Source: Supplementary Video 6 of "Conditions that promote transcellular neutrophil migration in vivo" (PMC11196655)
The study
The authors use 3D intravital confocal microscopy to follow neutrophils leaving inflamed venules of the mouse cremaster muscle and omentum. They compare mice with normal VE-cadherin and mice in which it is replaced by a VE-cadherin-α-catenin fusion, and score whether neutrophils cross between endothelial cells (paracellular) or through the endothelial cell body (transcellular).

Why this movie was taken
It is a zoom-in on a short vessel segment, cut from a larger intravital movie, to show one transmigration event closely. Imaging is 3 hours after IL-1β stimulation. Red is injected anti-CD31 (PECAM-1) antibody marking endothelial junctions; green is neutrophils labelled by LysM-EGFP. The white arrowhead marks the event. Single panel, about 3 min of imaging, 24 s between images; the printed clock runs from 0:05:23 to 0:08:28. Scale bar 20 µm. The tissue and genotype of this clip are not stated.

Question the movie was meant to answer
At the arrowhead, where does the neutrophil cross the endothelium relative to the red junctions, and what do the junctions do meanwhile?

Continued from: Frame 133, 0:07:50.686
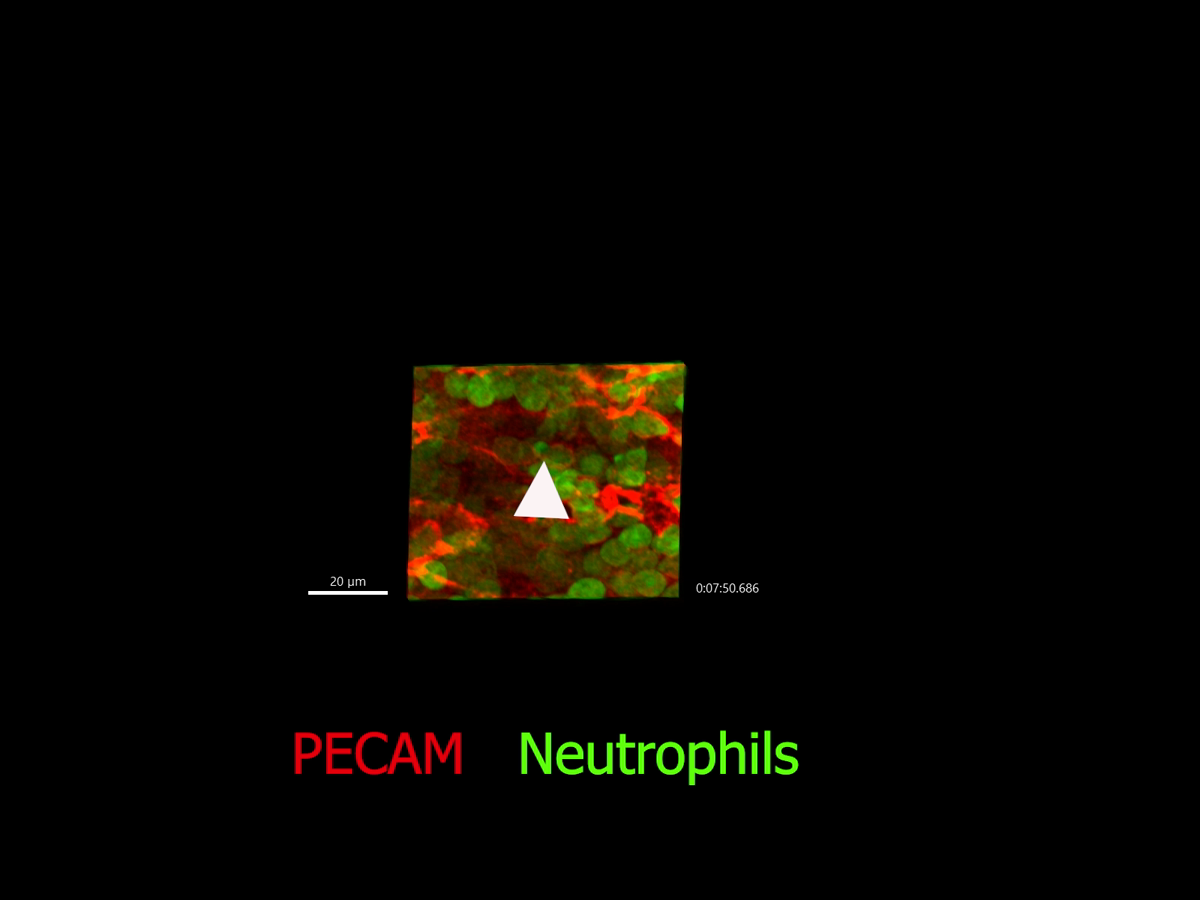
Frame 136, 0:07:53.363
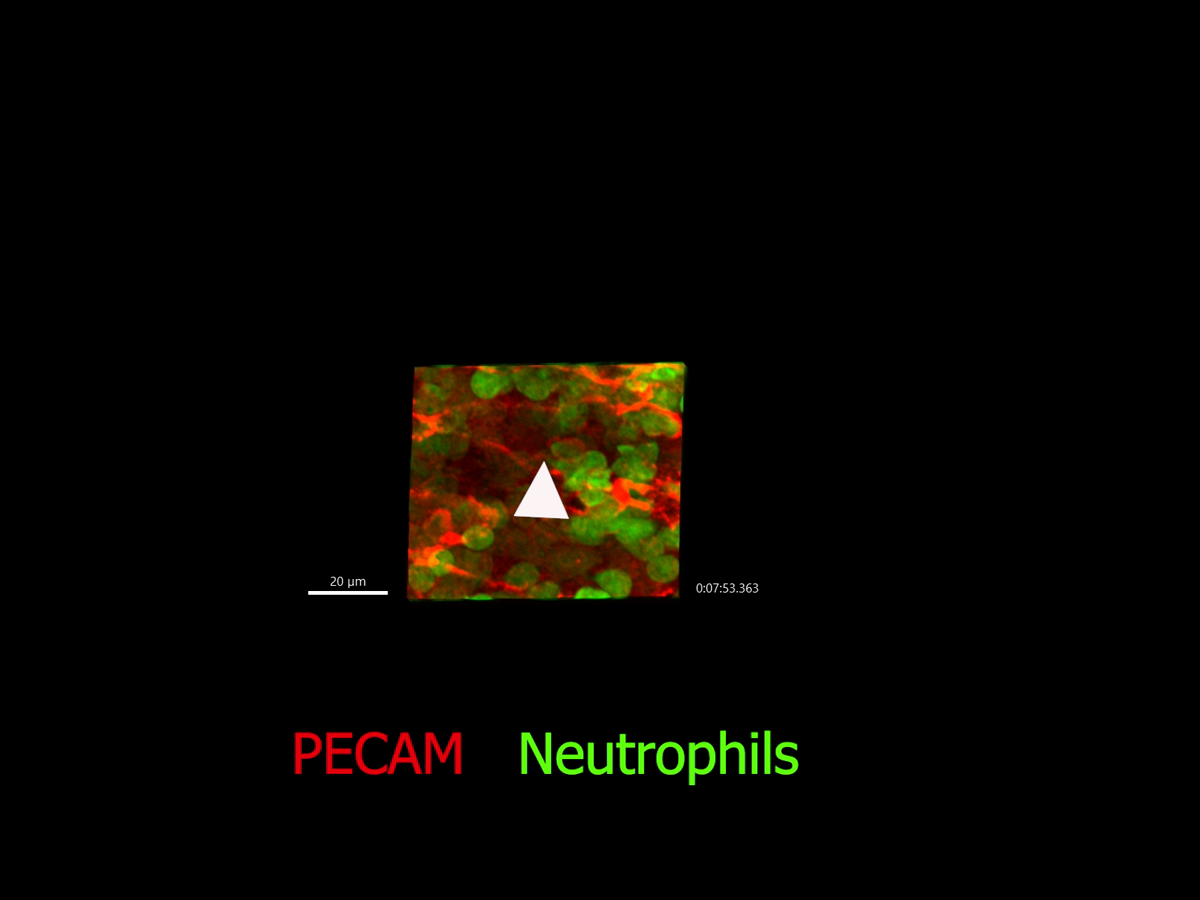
The endothelial cell has resealed: the pore beyond the arrowhead tip is gone, and so is the neutrophil plug that filled it. At the drift-corrected site, the PECAM-1 signal is back to at least the level around it, and neutrophil signal has dropped to about a quarter. The opening was recorded over about 75 s and must have opened and closed within roughly 2 min, close to the average crossing time in culture (PMC4737874). The dim oval neutrophil, now outlined by a complete PECAM-1 rim about 10 by 6 µm, lies across the place. It is probably the cell that crossed, now under the endothelium, although without depth this remains an inference.

The wall has drifted about 3 µm, which exposes a short, bright PECAM-1 segment beside the tip. The PECAM-1-only version of this clip, which has no marker, shows that this segment was there unbroken throughout, about 7–8 µm from the pore, so it does not make the event paracellular. That version also shows a separate hole, about 1 µm wide, in the junction band under the marker. It was first evident one volume ago and is darker now, so another neutrophil may be using a junction there.

The lobed neutrophil cluster has moved with the wall and largely kept its arrangement, so its cells are probably adherent, within the wall or already outside it. A dark gap edged by PECAM-1 adjoins them with no neutrophil in it. Neutrophil signal again overlaps the slit in the thick PECAM-1 ring, with depth unresolved.

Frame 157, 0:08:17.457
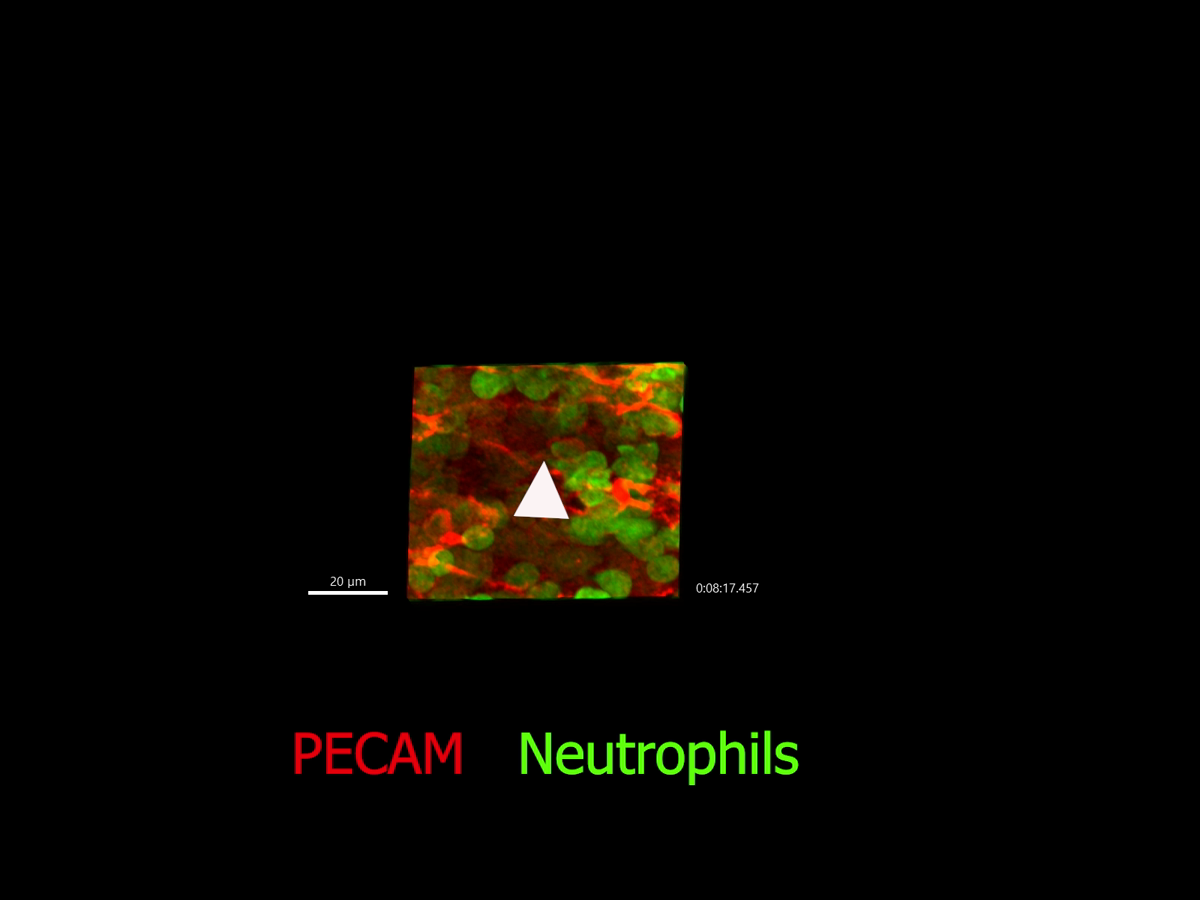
Neither the neutrophils nor the endothelium can be shown to have changed here. Every neutrophil outline and PECAM-1 strand is identical throughout, even among neutrophils that were replaced between earlier volumes. The 24 s on the clock match one imaging interval, so this is almost certainly a single recorded volume still on display. The stillness therefore adds no support to my suggestion that the lobed neutrophil cluster is adherent, and it does not show that the resealed endothelium or the slit in the thick PECAM-1 ring is stable.

The PECAM-1-edged gap between the marker and the cluster, about 3 µm across, is dark in both channels. In the PECAM-1-only version of the clip it is present from the first volume, so it did not open with the crossing. It could be a lasting space between endothelial cells or unlabelled surface framed by intact junctions, and no neutrophil is seen in it.

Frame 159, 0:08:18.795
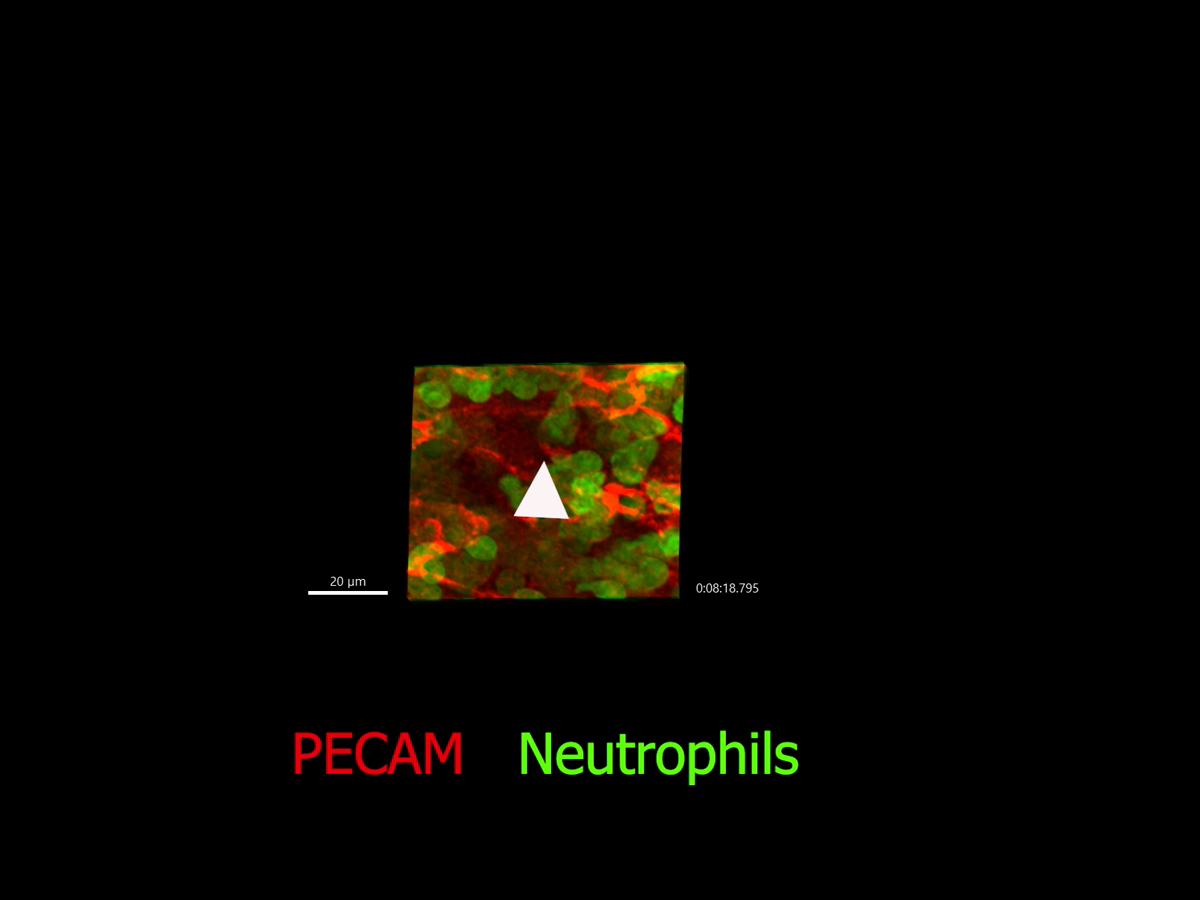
The endothelial cell stays sealed where the neutrophil crossed: the PECAM-1 surface there is continuous and almost no neutrophil signal remains. The PECAM-1-rimmed oval has changed into a short, irregular patch of PECAM-1 about 8 µm long beside the former pore, and the dim neutrophil it enclosed can no longer be picked out. That cell has probably moved away beneath the endothelium or is hidden by neighbours; its path is not shown.

A different neutrophil, about 5 µm wide, now lies beside the marker, 2–3 µm from the beaded PECAM-1 strand, which has shifted about 3 µm with the wall. It may be probing that junction or crawling past at another depth. Its nearness in projection shows neither contact nor crossing.

The lobed neutrophil cluster has largely kept its arrangement again while many neighbours were replaced, which supports adhesion. The dark gap beside it is covered by neutrophil signal and the marker, but the PECAM-1-only version shows it still there, along with the newer small hole in the junction band. The gap in the thick PECAM-1 ring has widened to about 5 by 2.4 µm with neutrophil signal inside, but no passage is shown.

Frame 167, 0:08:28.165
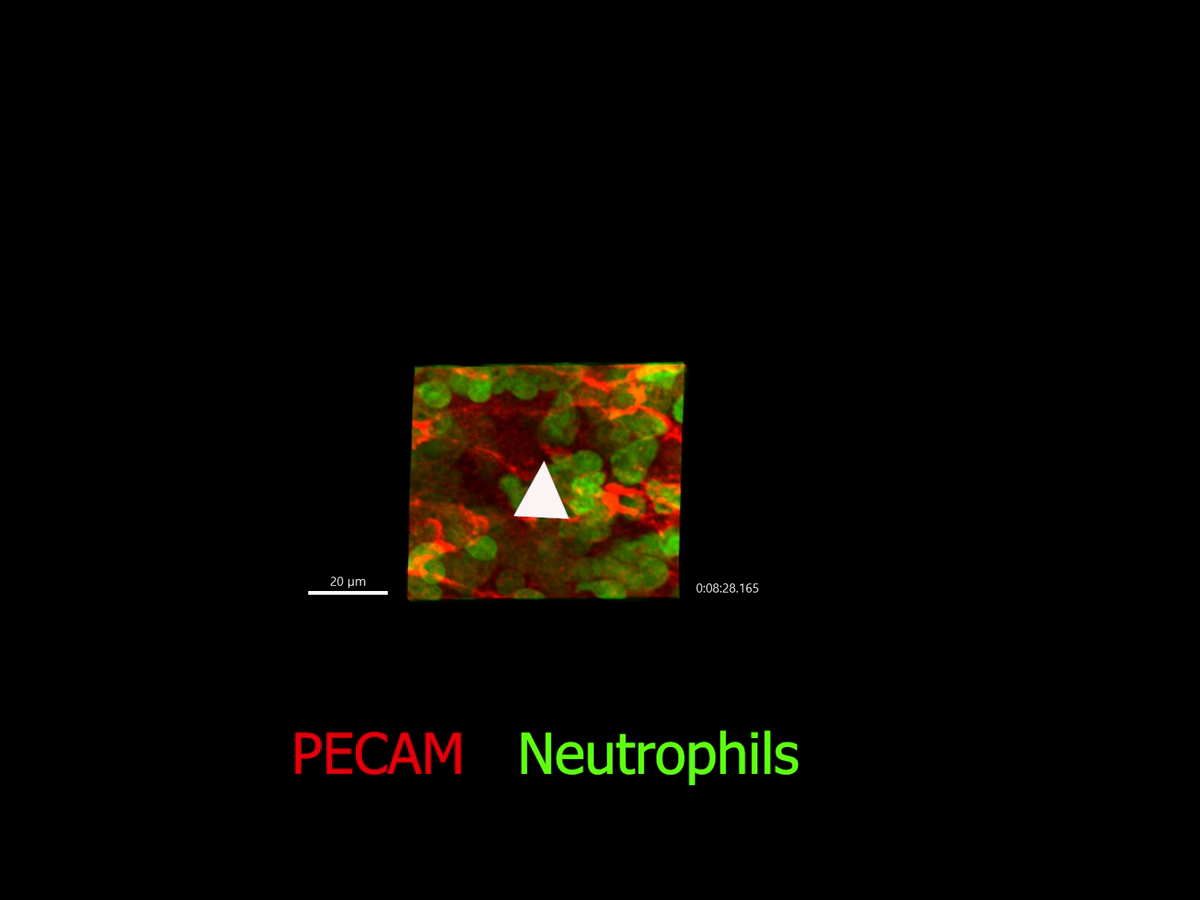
Neither the neutrophils nor the endothelium can be shown to have changed here: every cell outline and PECAM-1 strand is identical, and the clock's 9 s fit within one 24 s imaging interval, so this is almost certainly the same recorded volume. The elongated neutrophil beside the arrowhead therefore cannot be called arrested at the junction.

The thick PECAM-1 farther along surrounds a gap that is brightly bordered on three sides, with a neutrophil's rounded edge at its weaker side, away from the arrowhead. That cell may be lodged at a junction, or may simply lie above or below it.

The clip ends with recruitment still busy and the endothelial cell closed again at the crossing site. A pore opened and closed in its body around neutrophil signal, away from unbroken junctions, so the arrowhead event is best read as transcellular. Only its direction, from lumen to tissue, is inferred, and side views through the wall would confirm it.

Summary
In this inflamed venule, a neutrophil appears to cross through the body of an endothelial cell and not between cells. Eight distinct volumes were recorded. At 0:05:23 and 0:05:48, a rounded neutrophil lay just beyond the arrowhead tip over a continuous PECAM-1 surface. At 0:06:14, a hole about 2 µm wide opened under its edge. By 0:06:38 the hole was about 4 by 2.5 µm and filled by the neutrophil, whose 6 µm body was wider than the pore. It remained open at 0:07:03, when a dim, PECAM-1-rimmed neutrophil appeared beside it. At 0:07:29 it had shrunk around a 3 µm plug, and by 0:07:53 it had closed and the plug was gone. Opening and closing took at most about 2 min, similar to the average crossing in cultured endothelium (PMC4737874). Meanwhile, neutrophil traffic was heavy, a lobed cluster largely persisted beside the marker, and a gap in thick PECAM-1 farther along lengthened.

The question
The neutrophil passes through the endothelial cell's face, at a pore about 7 µm from the bright junctions on either side, so the route is transcellular. The pore stays at one place in the wall over four volumes (0:06:14 to 0:07:29), contains neutrophil signal throughout, and loses up to about four-fifths of its PECAM-1 haze, whereas other neutrophils do not remove the haze. The nearby junctions stay unbroken; they move with tissue drift but do not part around the cell. A thin PECAM-1 line edges the pore at 0:06:14, so a very faint junction cannot be wholly excluded. The lumen-to-tissue direction is inferred, because depth is unresolved.

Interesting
First, the pore closes in step with the loss of the neutrophil plug, and is never seen empty. In culture, a RhoA-driven contractile actin ring confines and closes such pores (PMC4737874). I am confident of the closure, but its cause is not shown. An endothelial F-actin reporter and a plasma tracer could test for a ring and for leak.

Second, a PECAM-1-rimmed oval lies beside the pore as it closes and becomes an irregular patch by 0:08:18. It may be the emerged neutrophil carrying its own PECAM-1, or endothelial membrane wrapped around a cell, as in the endothelial domes described in cremaster venules (PMC2250804). Confidence is moderate. Side views, and neutrophils lacking PECAM-1, would separate these.

Third, junctions nearby have openings of their own. The PECAM-1-only version shows a hole about 1 µm wide appearing in the junction band under the marker from 0:07:29, next to a gap present throughout, while the gap in thick PECAM-1 lengthens from about 3 to 5 µm. The lobed neutrophil cluster lies between them, so this may be a favoured junctional exit site. Passage is not shown. Tracking single photoconverted neutrophils with VE-cadherin labelled could test it, and comparing mice with the VE-cadherin–α-catenin fusion would show whether junctional openings are lost while transcellular pores remain.

